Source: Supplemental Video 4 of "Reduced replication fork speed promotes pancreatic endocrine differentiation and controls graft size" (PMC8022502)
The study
The authors differentiate human pluripotent stem cells toward insulin-producing cells, expose them to compounds that interfere with DNA replication or the cell cycle, mainly the DNA polymerase inhibitor aphidicolin (APH), and test differentiation, growth and function in culture and after transplantation into mice.

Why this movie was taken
It is one of six live-imaging movies (Supplemental Videos 1-6) of progenitor clusters, with or without APH, imaged from day 15 of differentiation, when APH was added. The caption gives only the number, so it is not certain whether this one is control or APH-treated. The cells should be the MEL1 human embryonic stem cell line carrying an insulin-GFP reporter: green reports insulin expression. Single fluorescence channel, 20x, one field (printed label: Beacon 1 of 6). 217 intervals, about 30 min apart by the printed clock, which reads 102:29:52 (h:min:s) at interval 206. No scale bar in the frames shown.

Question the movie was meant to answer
Does insulin-GFP signal change in the cluster over time, when, and how brightly?

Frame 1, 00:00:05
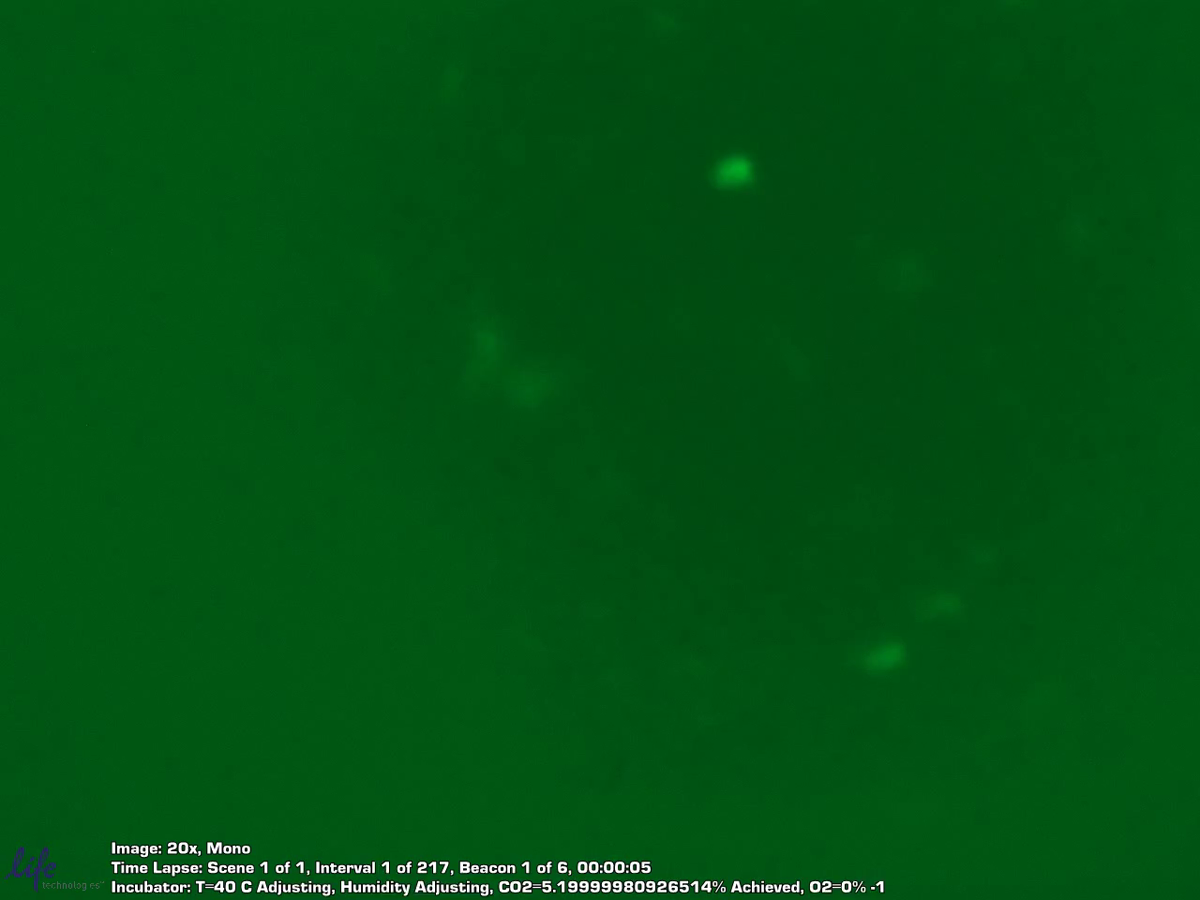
The system is a cluster of stem-cell-derived pancreatic progenitors at day 15, when, from other work, some cells are leaving the progenitor state. In that known sequence, PDX1/NKX6.1 progenitors transiently switch on NGN3, exit the cell cycle and activate hormone genes. GFP here reports activity of the insulin gene, not insulin secretion. Because GFP must be made and mature, and then persists, it lags transcription by hours and records accumulated expression.

The experiment asks whether blocking replication shifts that decision. APH inhibits the replicative DNA polymerases and so stalls cells in S phase, which could push progenitors out of division and toward endocrine fate, or simply stress or kill them. Whether this cluster received APH is unknown.

At the start, very few cells have visibly activated insulin. The cluster is probably the broad, dim area, darker than the surrounding medium, and within it one compact cell is clearly GFP-positive, a second near its lower margin is weaker, and a handful are faint. The faint cells may be early in expression or simply deeper and out of focus; an isolated bright spot could also be an autofluorescent dying cell. Most of the cluster is reporter-negative, consistent with progenitors, though GFP-negative cells could include other endocrine types.

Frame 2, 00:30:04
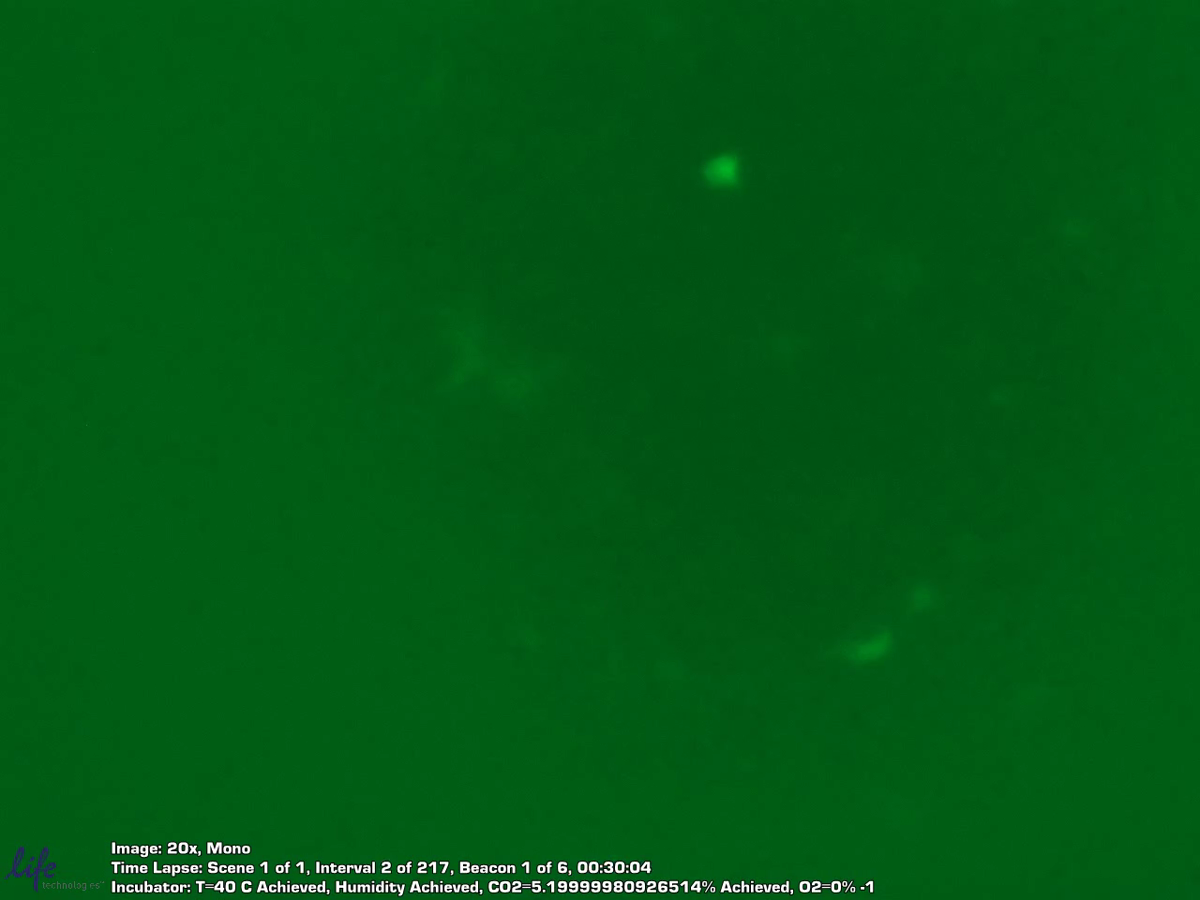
The cluster has not visibly recruited new insulin-expressing cells in this first half hour. The same few GFP-positive cells persist, with the compact cell still the strongest and the one near the lower margin still second. That is expected, because a progenitor committing now would need hours to activate the insulin gene and then make and mature enough GFP to be seen. These cells must therefore have turned on insulin before imaging began, and any effect of APH, if it was added, could not yet show in the reporter.

Most of the positive cells have moved slightly in the same direction, so the cluster as a whole probably shifted or settled as the incubator reached its set conditions. The lower-margin cell now looks curved, which could be a real shape change at the cluster surface or a change in focus. The general brightening includes the cell-free medium, so it is background rather than insulin expression.

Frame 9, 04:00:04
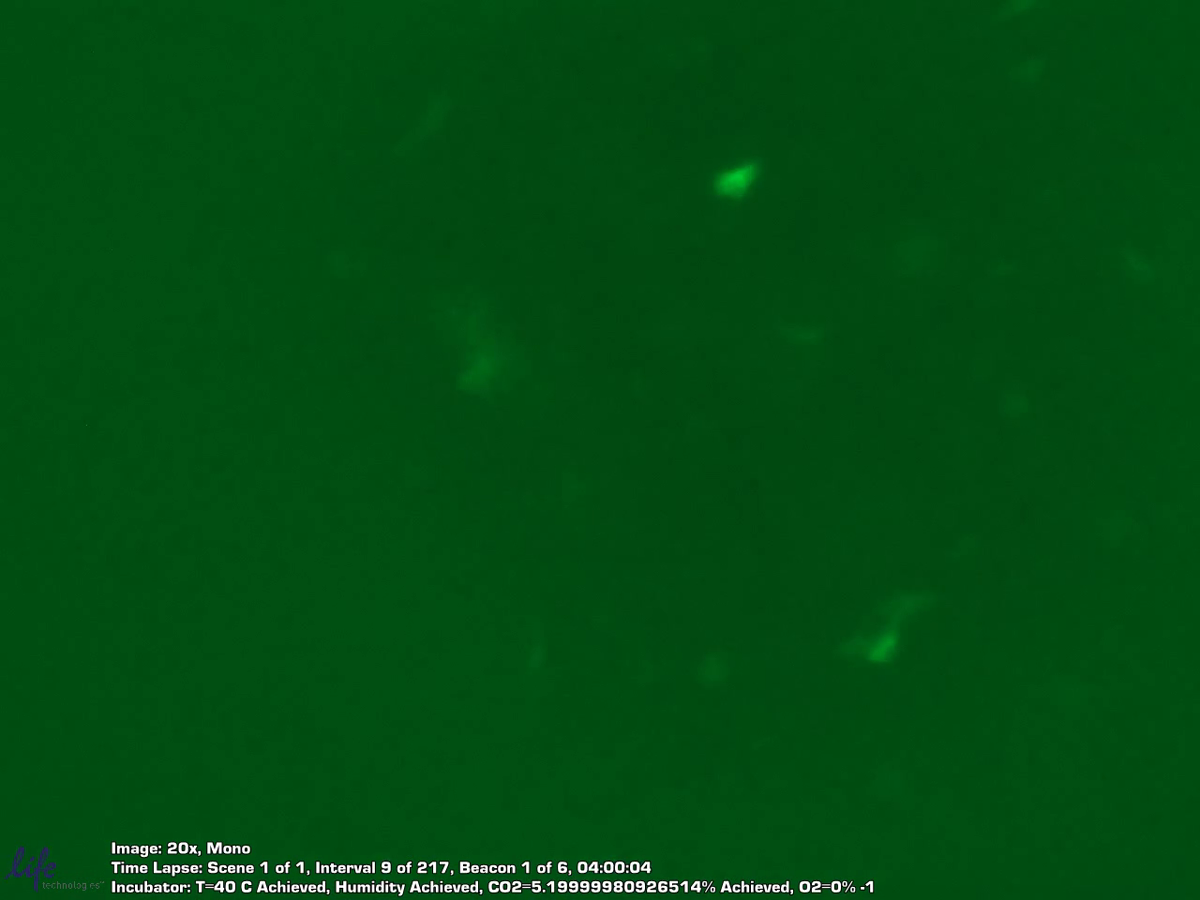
The few insulin-expressing cells are changing shape while the cluster as a whole stays mostly reporter-negative. The strongest cell goes from compact to tapered, putting out a short point within the first hour or so and then elongating along that axis while barely moving. The lower-margin cell becomes angular, and its signal now stretches toward the faint neighbour beside it, so the two may be touching or overlapping. Active cytoskeletal remodelling probably drives this, and newly formed endocrine cells elsewhere are known to extend protrusions and rearrange. Gradual reshaping with retained GFP makes a dying, autofluorescent cell less likely for the brightest spot, although rotation of the cluster could contribute.

Several faint cells, some elongated, are easier to distinguish. A few may be accumulating GFP, but the surrounding medium has dimmed and focus may have shifted, so this is not yet clear recruitment. Four hours is still early for a replication block to show in this reporter.

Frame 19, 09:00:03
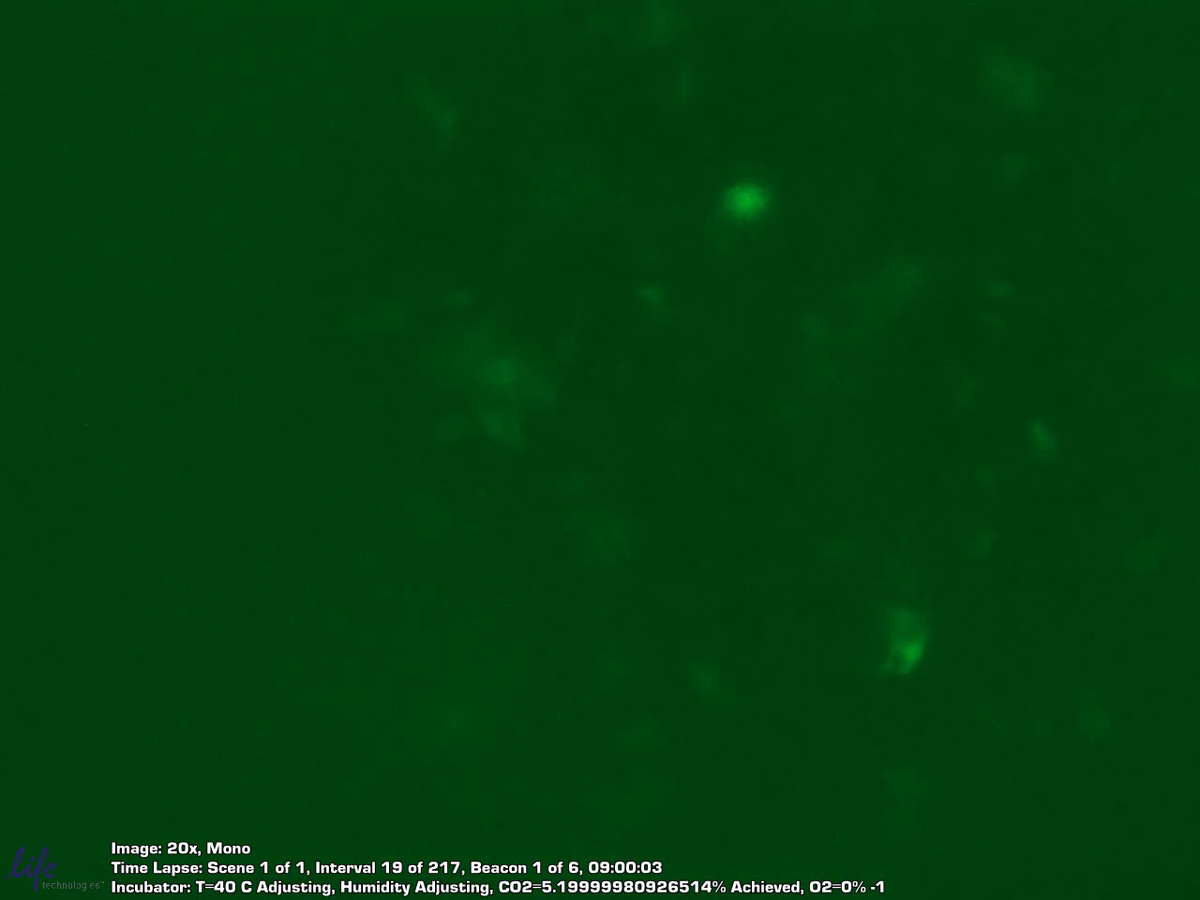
More cells are probably starting to show insulin reporter. Faint GFP-positive cells now appear in the upper and middle cluster where little was visible at 4 h. One small cell below the brightest one emerges as a dim smudge by about 6.5 h and is distinct by 9 h. The background falls over the same hours, which improves contrast, and focus may have changed, so some of these cells could simply be unmasked. The signal remains far below that of the two established cells. Any newly visible cells probably committed before imaging, so they say little about APH.

The established cells keep remodelling. The brightest retracts its point and rounds up from about 7.5 h; with no division seen, this probably reflects lost protrusion or a tilt out of focus. At the lower margin, the extended signal draws in into a compact curved outline around a dimmer centre, perhaps two cells pressed together or one wrapped around a GFP-negative neighbour.

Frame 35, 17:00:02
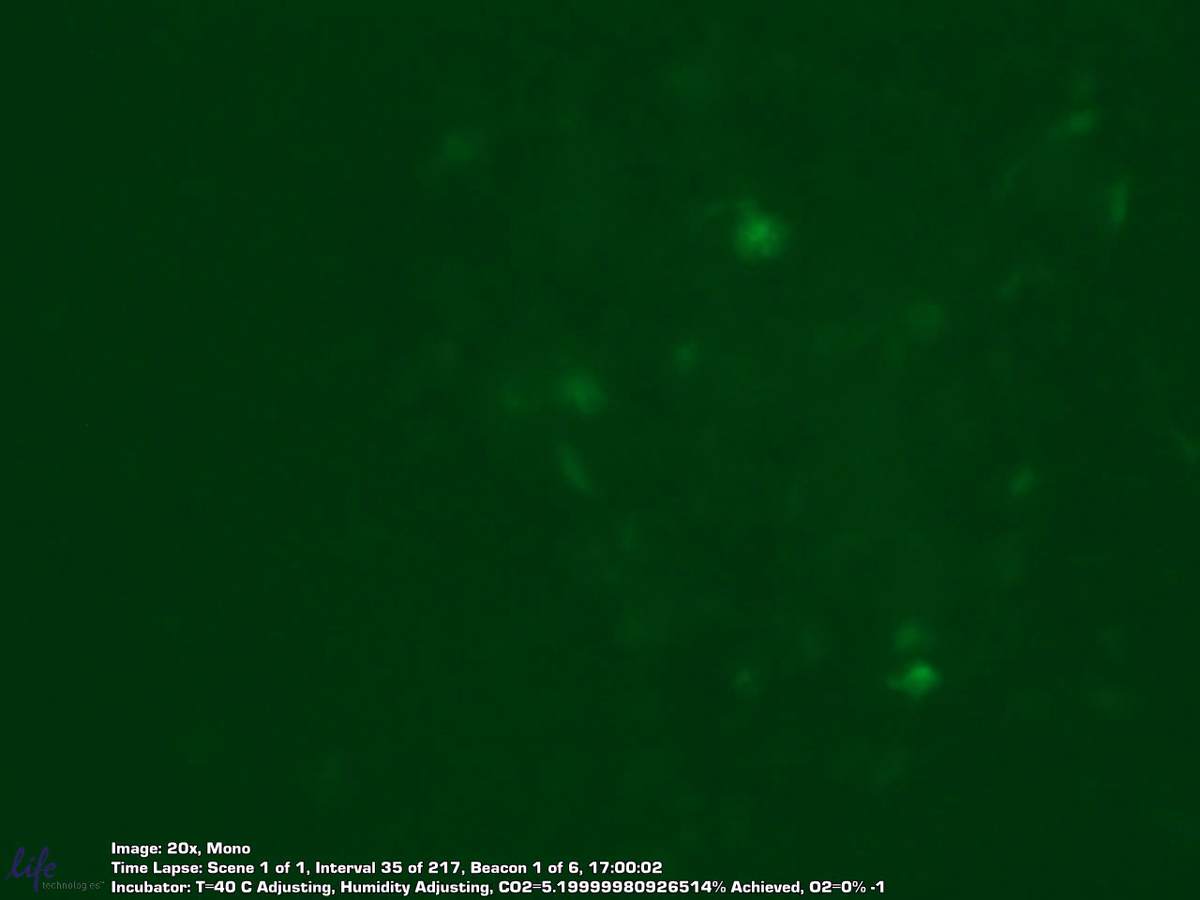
The insulin-positive cells are mainly rearranging, with no burst of new insulin activation by 17 h. At the lower margin, the compact signal stretches, shows two peaks by about 11.5 to 13 h, then separates into a bright cell and a dimmer one. This favours two cells pressed together over one wrapped around a neighbour. A division cannot be excluded, but their unequal GFP and the faint neighbour seen earlier argue against it.

In the middle of the cluster, a diffuse patch resolves into a rounded cell with a fainter companion, and the cell just below becomes spindle-shaped from about 13 h. Both shift toward the interior farther than the brightest cell does, so local migration, compaction or cluster rotation probably contributes. The brightest cell broadens from about 14 h and has a faint extension by 17 h, perhaps a renewed protrusion or an adjacent cell.

One elongated cell enters from outside the field, so its appearance is not recruitment. GFP accumulation remains modest, leaving any APH effect unresolved.

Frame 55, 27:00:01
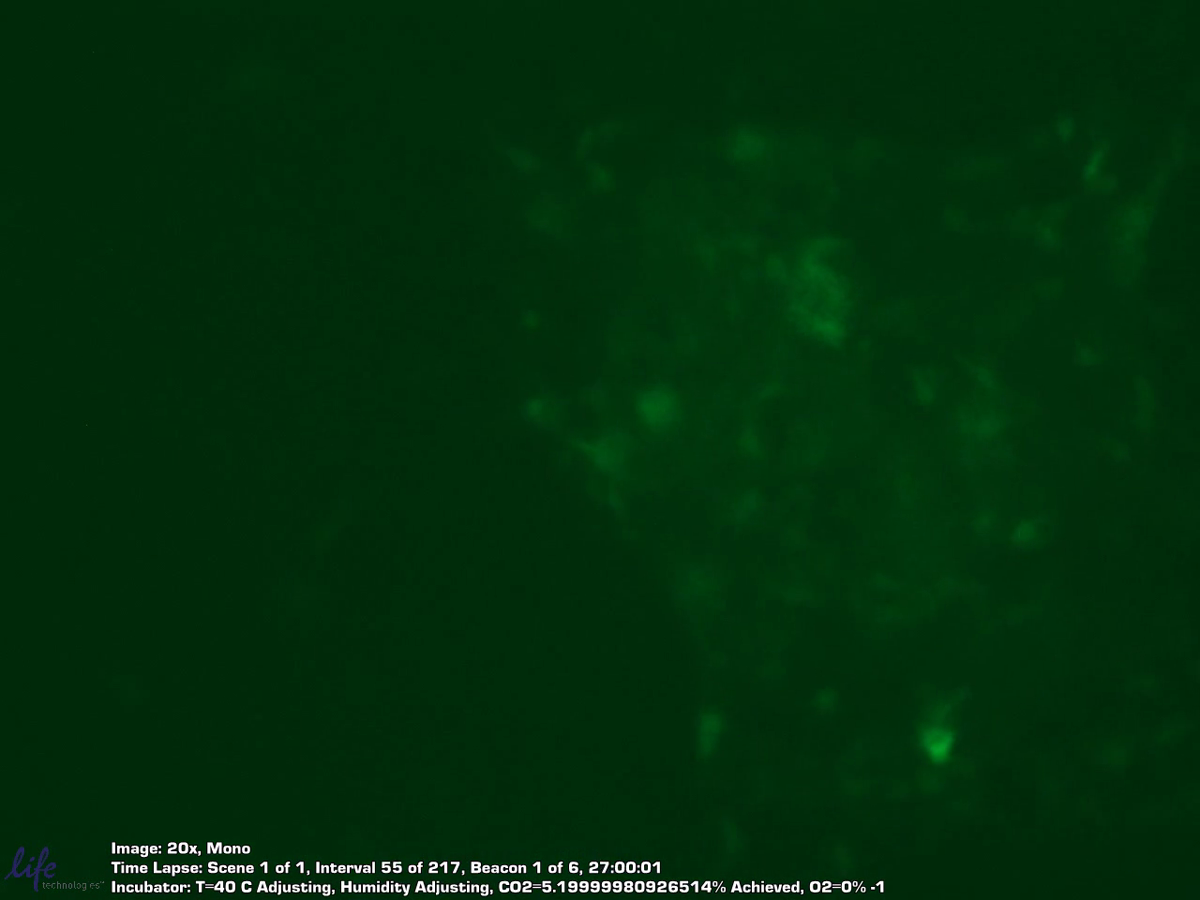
The cluster now probably contains more insulin-expressing cells, though mostly at low reporter levels. From about 20 to 22 h, faint GFP-positive cells become visible along its margins and through its interior, and by 27 h its body outshines the cell-free medium, reversing the starting contrast. Weak GFP in many cells would explain this, as would out-of-focus signal, autofluorescence or the falling background. Cells committing after imaging began could now be contributing, but an APH effect cannot be assigned without knowing the treatment.

The cluster also appears to compact: GFP-positive cells on the medium-facing side move inward farther than those opposite, on top of a shared drift, though rotation could contribute.

The formerly brightest cell becomes a broader, dimmer, mottled patch from about 20.5 h, possibly through spreading, overlap with positive neighbours, defocus or early fragmentation. The lower-margin cell, now brightest, elongates and then shortens again; its dim neighbour is lost as a separate signal by 20.5 h, probably through overlap or defocus.

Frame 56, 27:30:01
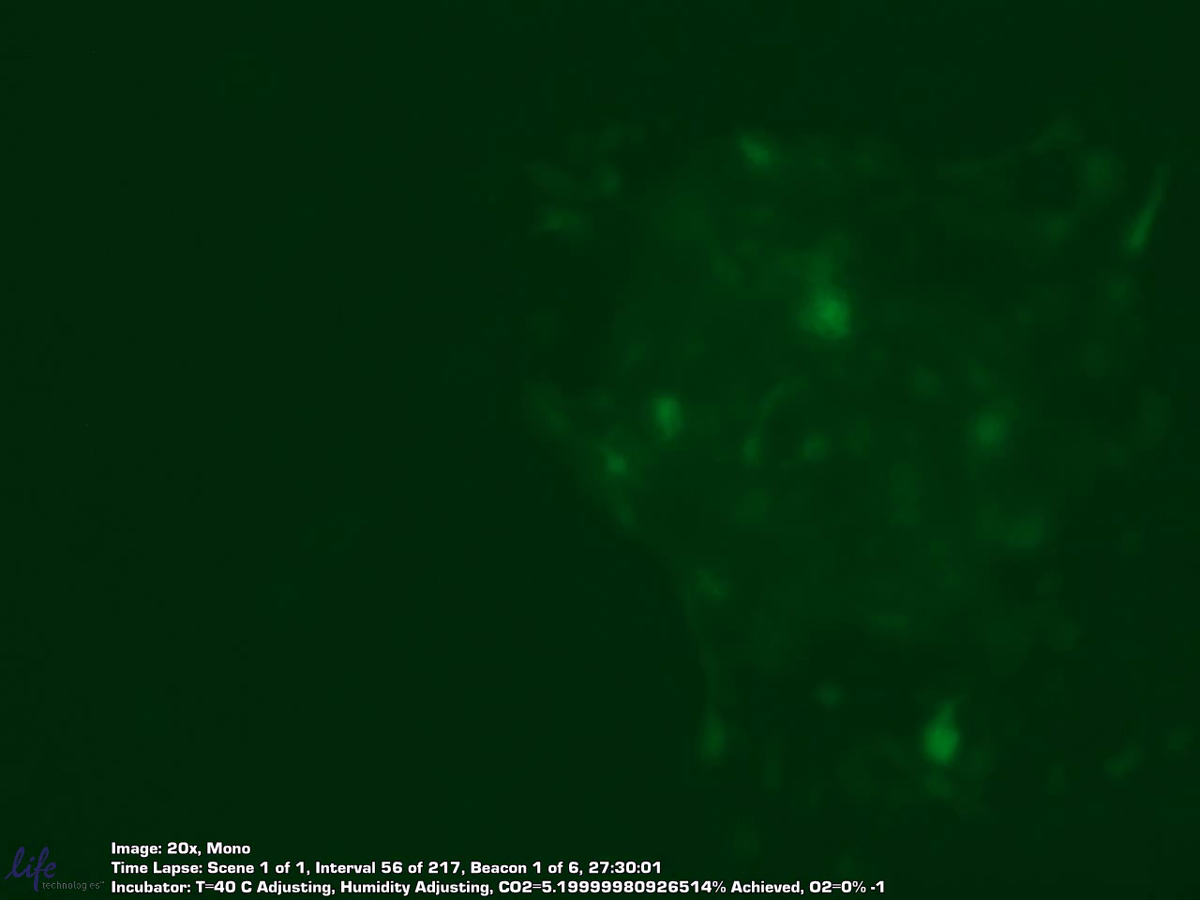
The insulin-reporter pattern changes abruptly across the whole cluster in one 30-minute interval, too fast and too widespread for new GFP synthesis. Several cells sharpen while others fade, including a small bright one near the upper far edge, so a different layer of the cluster has probably come into focus. The medium darkens at the same moment here and in all five companion fields, which points to a change in the instrument, such as a refocus, more than to a tilt of this cluster. This is not recruitment.

The new plane shows more of the positive cells' form. The mottled patch now contains a compact GFP-positive cell with a dimmer extension above it, which makes the fragmentation I suggested earlier less likely than defocus or overlap. The mid-cluster rounded cell becomes tapered, and the lower-margin cell, still among the brightest, is teardrop-shaped with a short point. A weak interior cell shows a thin curved process, and a fine strand runs along the medium-facing margin to another weak cell. These are probably protrusions of insulin-expressing cells, though they could have existed before, out of focus.

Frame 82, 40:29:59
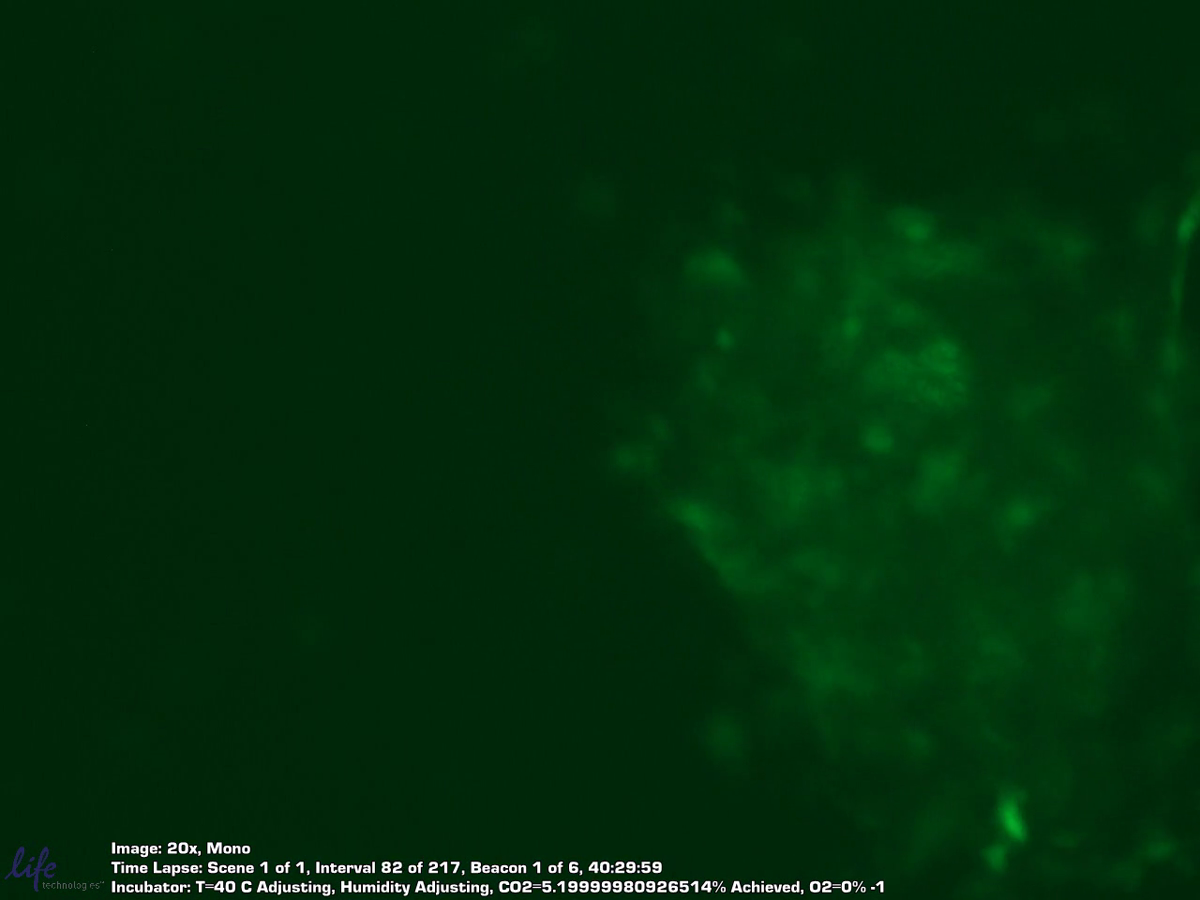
More cells in the cluster are now showing insulin reporter, and the new signal is still weak per cell. From about 32 to 34 h, faint GFP-positive patches multiply through the interior and along the medium-facing margin. The rise takes hours while the medium stays dark, which fits GFP accumulation better than the earlier focus jump or a falling background. Compaction probably adds to it by stacking positive cells: the medium-facing margin moves inward faster than the opposite side, on top of shared drift. Cells that committed after imaging began have had time to contribute, with or without APH.

The formerly brightest cell's patch widens well beyond one cell and becomes streaked, probably several overlapping positive cells, though fragmentation is possible again. The lower-margin cell regains a small, dim companion by 34 h, perhaps its earlier neighbour. The cell on the marginal strand shortens by 34 h, then fades and ends just outside the retreating edge, suggesting lost attachment or defocus.

